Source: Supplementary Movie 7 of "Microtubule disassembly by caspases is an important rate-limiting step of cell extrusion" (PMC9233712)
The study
The authors film the notum, a single-layer epithelium on the back of the thorax, in living Drosophila pupae. Many cells along its midline die and are expelled from the layer (cell extrusion). They ask which cell components change when a cell begins to shrink its apical surface, following adhesion, cytoskeletal and matrix-attachment markers.

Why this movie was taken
It is part of a survey of candidate factors. The apical side of the tissue faces the cuticle and its extracellular matrix, so attachment there was checked. The pupa (about 16 h after pupal formation) carries ubi-Talin-GFP, which reports Talin, an integrin adhesion component. One greyscale panel, with no separate cell-outline marker; brighter means more Talin-GFP. The printed clock runs from 00:00 to 50:00 min:s over 51 frames, so about 1 min per frame. Scale bar 5 µm. The full caption was not available; the marker is inferred from the text and genotype table. The extruding cell is not labelled in the frames seen, and the exact focal plane is not stated.

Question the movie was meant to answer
Does the level or distribution of Talin-GFP change during cell extrusion, and if so, when and where?

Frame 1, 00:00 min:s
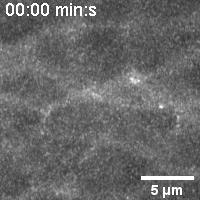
The pupal notum is a single sheet of epithelial cells, joined to one another by apical junctions and facing the cuticle and its matrix above. Talin is the cytoplasmic adaptor that binds integrin tails and couples them to actin, so clustered Talin-GFP suggests integrin-based attachment, while the diffuse signal is probably the unbound cytosolic pool. A midline cell that dies must shrink its apical surface to almost nothing while its neighbours close over it. If apical matrix anchorage resists that shrinkage, Talin might be lost before or during constriction; alternatively it could concentrate as the surface contracts, or stay unchanged and simply be carried along.

At the start, most Talin is diffuse and only weakly organised. A broad, slightly Talin-rich band about 12 µm long and up to 3 µm wide crosses the middle of the tissue, with Talin-poor cells above and below it. The band could be a blurred border or an elongated cell in its own right. A few brighter clusters lie along it, the strongest on its upper side, and short streaks mark both far corners of the Talin-poor region below. These clusters may be small integrin adhesions, but vesicles or aggregates could look the same. Without a junction marker the outlines are provisional, the extruding cell cannot yet be named, and this frame serves as the baseline.

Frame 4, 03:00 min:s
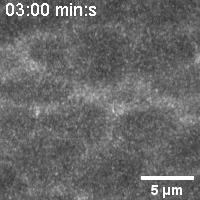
Talin is being rearranged locally on a timescale of about a minute, with no sustained gain or loss across the tissue. The bright cluster on the upper side of the Talin-rich band is gone by 01:00, whereas signal at the two far corners of the Talin-poor region below the band keeps returning and is weaker again by 03:00. A new small patch then appears on the lower side of the band, midway along, while the diffuse band itself persists. Brief clusters like these could be short-lived integrin adhesions assembling and dissolving, but moving vesicles or slight focus changes would look much the same.

The corner signals do not draw together, so there is no sign yet of apical constriction, and these fluctuations cannot be tied to extrusion. At 03:00 a faint strip of Talin extends from the new patch down across the Talin-poor region. It is probably the contact between two neighbouring cells, which would place the patch at a three-cell vertex where both meet the band.

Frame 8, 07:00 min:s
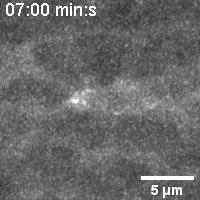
Talin clusters keep forming and dissolving at different places on cell edges, most within one to two minutes, while the diffuse pool stays about constant. Two clusters near the upper edge of a neighbouring cell at 04:00 leave only one nearby by 05:00 and none by 06:00. One site is more persistent: the corner near the far end of the central band has carried Talin on and off since the start, peaks at 05:00 as a small angular cluster and is gone by 07:00. A stronger patch, nearly 2 µm² in area, then appears at the band's opposite tip, with a thin line on its lower side where the two cells below meet it. Integrin adhesions forming where membrane or cortex is briefly pulled would fit, and vertices that are pulled repeatedly could keep rebuilding theirs, though membrane folds or vesicles could look similar.

The diffuse band now looks less like a border and more like a spindle-shaped cell, about 10 by 3 µm. The strip first seen at 03:00 is faint in any one frame but keeps its place, so two Talin-poor cells lie side by side below the spindle. The spindle could be the extruding cell, but it has not measurably narrowed. Because clusters also appear in its surroundings, the new patch is not yet evidence of an extrusion-specific change.

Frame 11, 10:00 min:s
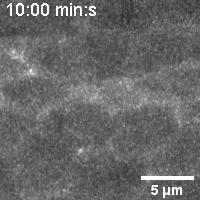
The central spindle-shaped cell loses its clustered Talin while its diffuse pool remains. The strong patch at its tip shrinks to one compact spot by 08:00 and is gone by 09:00, and the thin line along its lower side is already gone at 08:00. The 09:00 view is softer everywhere, so focus may hide small clusters then, but the tip patch is still absent when detail returns at 10:00.

At 10:00, new clusters appear elsewhere: two about 2.5 µm apart along what is probably a neighbour's edge, beyond the tip that lost its patch, and one isolated spot on the opposite side of the spindle. This supports tissue-wide turnover of small, short-lived attachments, perhaps integrin sites that assemble under local tension and then release, although vesicles remain possible.

The spindle is still about 3 µm wide, with no clear constriction. The loss of its patch therefore looks like ordinary turnover, not detachment ahead of extrusion.

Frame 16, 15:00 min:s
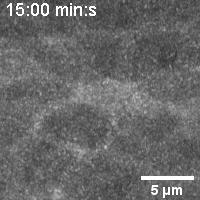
The spindle-shaped cell rebuilds a Talin cluster at the same tip that lost its patch by 09:00, then loses it again, which supports reversible turnover over permanent detachment. A short streak appears at 11:00, becomes two spots about 1 µm further into the cell at 12:00, is strongest near there at 13:00 and is gone by 14:00. If these are integrin adhesions, that tip is probably pulled repeatedly; the inward step could be sliding or new assembly beside the old site. The neighbour's pair falls to one bright spot by 11:00 and none by 12:00.

By 14:00–15:00, Talin more clearly borders a Talin-poor cell just below the spindle, about 7 by 4 µm, with a few small spots along its far edge. It is one of the pair of neighbours that have been there since the start, set apart by the same faint contact, so its sharper outline need not mean a change in the cell; a small focus shift could also reveal it. It gives no reason to be taken as the extruding cell. The spindle stays about 3 µm wide with its diffuse Talin retained, so it shows no clear constriction yet.

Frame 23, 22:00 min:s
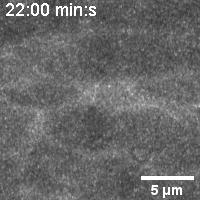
The spindle-shaped cell assembles another large Talin cluster at its tip, then dissolves it within about a minute. A spot appears there at 16:00, widens into a patch just over 1 µm across at 17:00, slightly smaller than the one at 07:00, and is gone by 18:00, while the diffuse pool remains. A weaker streak near the opposite end at 17:00 follows the same course. A brief local pull on the cortex could recruit Talin to integrins this way, though a membrane fold remains possible.

Neighbours do the same: a jagged cluster about 2 µm long at the end of the Talin-poor cell at 20:00 has largely dispersed by 21:00. Such turnover is therefore not specific to the spindle.

The spindle's Talin-rich body becomes more compact without clearly losing area. It is nearly 8 by 3.5 µm at 18:00–19:00, shorter but a little broader than before, with an area still near 20 µm²; by 22:00 it is back to about 3 µm wide. This is more likely a change of shape, with its thin ends withdrawing or leaving the plane, than apical constriction. No sustained Talin change yet accompanies extrusion.

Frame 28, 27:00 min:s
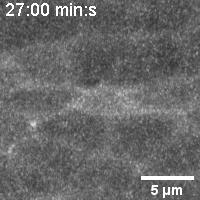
The spindle-shaped cell keeps its diffuse Talin and most of its area while its outline against its neighbours becomes clearer. From 24:00, Talin-poor cells lie above and below it and beyond both ends, with faint bands of signal running from its corners between them. By 26:00–27:00 the contact between the two cells below is plain again. These bands are probably contacts between neighbouring cells, although a slight focus shift could help reveal them. The earlier 10 µm length probably included such contacts; the body is now about 8 by 3 µm, near 20 µm², much as it was ten minutes before, so it shows no clear constriction.

Talin clustering remains transient. An oblique cluster about 2 µm long appears at one end of the spindle at 26:00 and has mostly dispersed by 27:00, as two compact spots about 3 µm apart stand out along a nearby neighbour's edge. This fits integrin adhesions briefly assembling where cortex is pulled, with folds or vesicles still possible, and again it is not specific to the candidate cell.

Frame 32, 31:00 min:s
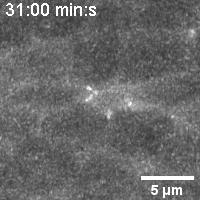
The spindle-shaped cell now carries several Talin clusters at once, a step up from the single patches seen earlier. One forms at its end at 29:00, compacts into a bright spot at 30:00 and opens into a forked cluster about 1.3 µm across at 31:00. It holds nearly the same place for at least two minutes, so it is a little more durable than most. At 31:00 separate spots also appear on the cell's lower margin and toward its opposite end. Integrin sites assembling where the cortex is under stronger pull could explain this, and the fork might follow a cell corner, but membrane folding remains possible.

The cell's clustered end may have drawn inward by about 1 µm, a hint of constriction; its width is still near 3 µm and its diffuse Talin is retained. The neighbour's spot, strongest at 28:00, splits or is joined by a second at 29:00, and both have nearly vanished by 30:00. A new spot on a distant neighbour at 31:00 means clustering is still not exclusive to this cell.

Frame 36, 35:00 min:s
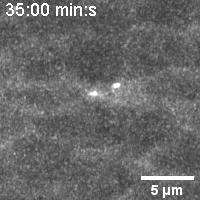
The spindle-shaped cell now concentrates Talin into two compact clusters, the brightest so far. The fork shrinks to one small spot by 32:00, and the cell's other spots fade by 33:00. A new cluster then appears on its upper margin at 33:00, brightens sharply by 34:00 and persists at 35:00. The end cluster never fully disappears: near the former fork, Talin spreads into a hazy patch at 33:00, gathers into a short streak at 34:00 and a compact patch at 35:00, about 2.2 µm from the first. One site at this end has therefore held Talin since 29:00, varying in strength.

Neighbours show only a small, brief spot at 34:00, so the accumulation is now mainly in this cell. Strengthening integrin sites under rising cortical pull would fit, but Talin gathered in membrane folding as the apical surface shrinks could look similar.

The Talin-rich body is getting smaller, from about 18–19 µm² at 31:00 to 15 µm² at 35:00, mostly by losing length at the clustered end. This is probably early constriction. The diffuse Talin between the clusters becomes stronger over the same minutes instead of fading, so Talin is rising as constriction starts, with no sign of loss before it.

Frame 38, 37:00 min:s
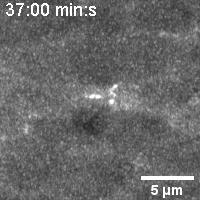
The spindle-shaped cell keeps adding clustered Talin and links it into a small network that closes in on itself, the strongest departure from the earlier turnover. A third cluster appears toward its lower margin at 36:00, opposite the upper one. By 37:00 the upper cluster has stretched into a kinked chain reaching the lower spot, spanning about 1.5 µm across the cell, while the end cluster has lengthened along the cell axis to about 1.5 µm.

The clusters also approach one another: the upper one has shifted toward the end cluster by a few tenths of a micrometre since 33:00, while the end cluster lies further into the cell than at 30:00. Individual shapes change each minute, but Talin has stayed clustered in this cell since 29:00, and neighbours show only faint, scattered patches. A contracting apical cortex that carries integrin sites inward could produce this, but Talin crowded into a buckling apical membrane would also look kinked and chain-like.

The body is now about 6.5 by 2.7 µm, near 13.5 µm², roughly a quarter smaller than at 30:00, while neighbouring outlines stay equally sharp. Apical constriction is therefore likely to be under way together with the clustering, not after it, and the diffuse pool shows no loss.

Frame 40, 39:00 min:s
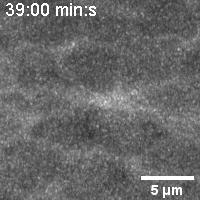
The spindle-shaped cell loses nearly all its clustered Talin within about two minutes while its diffuse pool stays. The kinked chain, lower spot and end cluster of 37:00 are reduced by 38:00 to a weak, grainy patch near where they lay, and by 39:00 only faint specks remain, the strongest still toward the same end. Integrin sites releasing together as cortical pull drops would fit, as would an apical membrane fold flattening out. Fine detail elsewhere in the tissue is as sharp at 38:00 and 39:00 as before, and a small patch on a neighbour is visible at 39:00, so a general loss of focus does not explain it, although this cell's own apical surface could have shifted in depth.

The bright network therefore looks like a strong pulse of about five minutes on top of weaker clustering that began at 29:00. The diffuse body, about 6 by 2.5 µm and 12–13 µm², stays at the reduced size it had reached at 36:00–37:00, without springing back or shrinking much further. The clusters were brightest while the cell was getting smaller and faded as shrinkage paused, which does not look like detachment ahead of extrusion.

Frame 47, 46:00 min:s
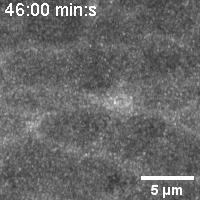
The spindle-shaped cell resumes shrinking its apical surface, mostly along its long axis, while it keeps its diffuse Talin. Its Talin-rich body holds near 14 µm² until 43:00, then falls to about 11 µm² at 44:00 and 9 µm² at 46:00, when it is a rounded patch roughly 4 by 2.5 µm. Only a faint tail remains where one end used to be, as if that end were drawing in while the Talin-poor neighbours close up. This continues the loss of area seen at 30:00–36:00, so the cell appears to constrict in steps with a pause between them; blurred edges limit the precision.

Before this, the same cell made another Talin pulse: a weak streak near that end at 40:00 gathered by 41:00 into a compact spot, very bright at 42:00, weaker at 43:00 and gone by 44:00. The spot moved inward by just under 1 µm as the end of the cell withdrew around it, so the retraction began while the cluster was still present, and area fell as it faded. Integrin sites riding on a contracting cortex, or a membrane fold, would fit. The earlier step overlapped with bright clusters too, so release of Talin need not come before constriction. A neighbour's corner also clusters Talin at 42:00 and 46:00.

Within the smaller profile, diffuse Talin stands out from the neighbours about one and a half times as strongly as at 08:00–20:00. Talin may be concentrating as the surface shrinks, or more cytoplasm may lie in the imaged plane.

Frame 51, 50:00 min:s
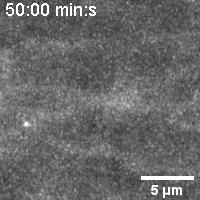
The spindle-shaped cell keeps its small apical profile but does not close, and it makes no new strong Talin cluster. Its rounded body stays roughly 4 by 2.5 µm, about 9 µm², from 46:00 to 50:00 with only fine specks inside, so the earlier shortening was probably real constriction, now slowed or paused. Its diffuse Talin remains well above the neighbours'. The slight dip at 50:00 is no larger than other single-frame swings, such as the one at 45:00, so it is not evidence that Talin is lost or that the cell is sinking.

Clustering moves instead to the far corner of the Talin-poor neighbour below. A kinked streak about 1.5 µm long forms there at 47:00, where faint bands meet at a probable three-cell vertex, loosens by 48:00–49:00, then returns as one compact bright spot at 50:00. Integrin sites may be recruited there by pulling at the vertex.

Overall, Talin clusters come and go in both candidate and neighbours, but they were strongest in the candidate while it constricted. Its area has fallen to less than half, and its diffuse Talin is denser than at the start. The movie shows no Talin loss before constriction and ends before extrusion is complete.

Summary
The notum is a single epithelial sheet whose apical side faces the cuticle matrix. Talin links integrins to actin, so its clusters may mark attachment sites, while the diffuse signal is probably unbound. A central spindle-shaped cell, richer in diffuse Talin than its neighbours, is the likeliest extruding cell, although nothing labels it.

For about 28 minutes, small Talin clusters form and dissolve, mostly within one to three minutes, in this cell and its neighbours. The spindle grows more compact, but its Talin-rich body keeps an area near 20 µm² (about 8 by 3 µm at 27:00). From 29:00 clustering intensifies in the spindle and its area starts to fall. Clusters build into a short chain and an end streak at 37:00, drawing toward one another, and are mostly lost by 39:00; another spot is very bright at 42:00 and gone by 44:00. Area falls in two steps, to about 13.5 µm² at 36:00 and, after a pause, to about 9 µm² at 46:00, probably through apical constriction. The cell then stays small and does not close by 50:00, when a neighbour's corner carries the brightest cluster.

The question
The movie answers partly. Talin's distribution changes during the probable constriction: clusters in the candidate are stronger and longer-lived at 29:00–31:00, 33:00–38:00 and 41:00–43:00, overlapping with its shrinkage. Its diffuse Talin is not lost. Contrast over the neighbours rises to about one and a half times its 08:00–20:00 level by 38:00–49:00, while the neighbours' own level barely changes. Because area falls by more than half, the summed diffuse signal in this plane drops, so crowding of existing Talin could explain the rise without extra recruitment. I see no Talin loss before or during constriction. Similar, mostly weaker clusters in neighbours (10:00, 28:00, 50:00) argue against an extrusion-specific switch. Without an outline marker, a known focal plane, completed extrusion or repeated cells, this movie cannot exclude a modest change or establish what triggers constriction.

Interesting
1. Talin clusters last minutes and recur at similar sites, notably the spindle's tip (07:00–08:00, 11:00–13:00, 16:00–17:00). They could be integrin attachments responding to pulses of cortical pull; larval epidermal cells of the fly abdomen have pulsed apical actomyosin (PMC7132776). The recurrence is fairly secure, its cause uncertain. Imaging Talin with myosin, βPS integrin and a membrane marker would separate adhesions from folds or vesicles; reducing myosin activity would test the dependence on pull.

2. Clusters move inward as the spindle shrinks: the end site shifts nearly 2 µm from 29:00 to 42:00, and the upper-margin cluster approaches it from 33:00 to 37:00. Talin may ride on a contracting apical cortex. Fixed anchors to the matrix would be expected to stay put, so these sites may slip, rebuild or not be firmly anchored. The movement is moderately secure, although sites flicker. Aligning many extrusions to constriction onset, with integrin attachment reduced or prolonged, would test whether attachment resists or helps.

3. The spindle has more diffuse Talin than its neighbours from early on (10:00, 27:00), and the contrast grows as it shrinks. It may contain more Talin, or more cytoplasm may lie in the imaged plane. The contrast is fairly secure, its meaning unknown. Z-stacks with a free cytosolic fluorophore would distinguish these, and tracking cell fates would show whether it predicts extrusion.

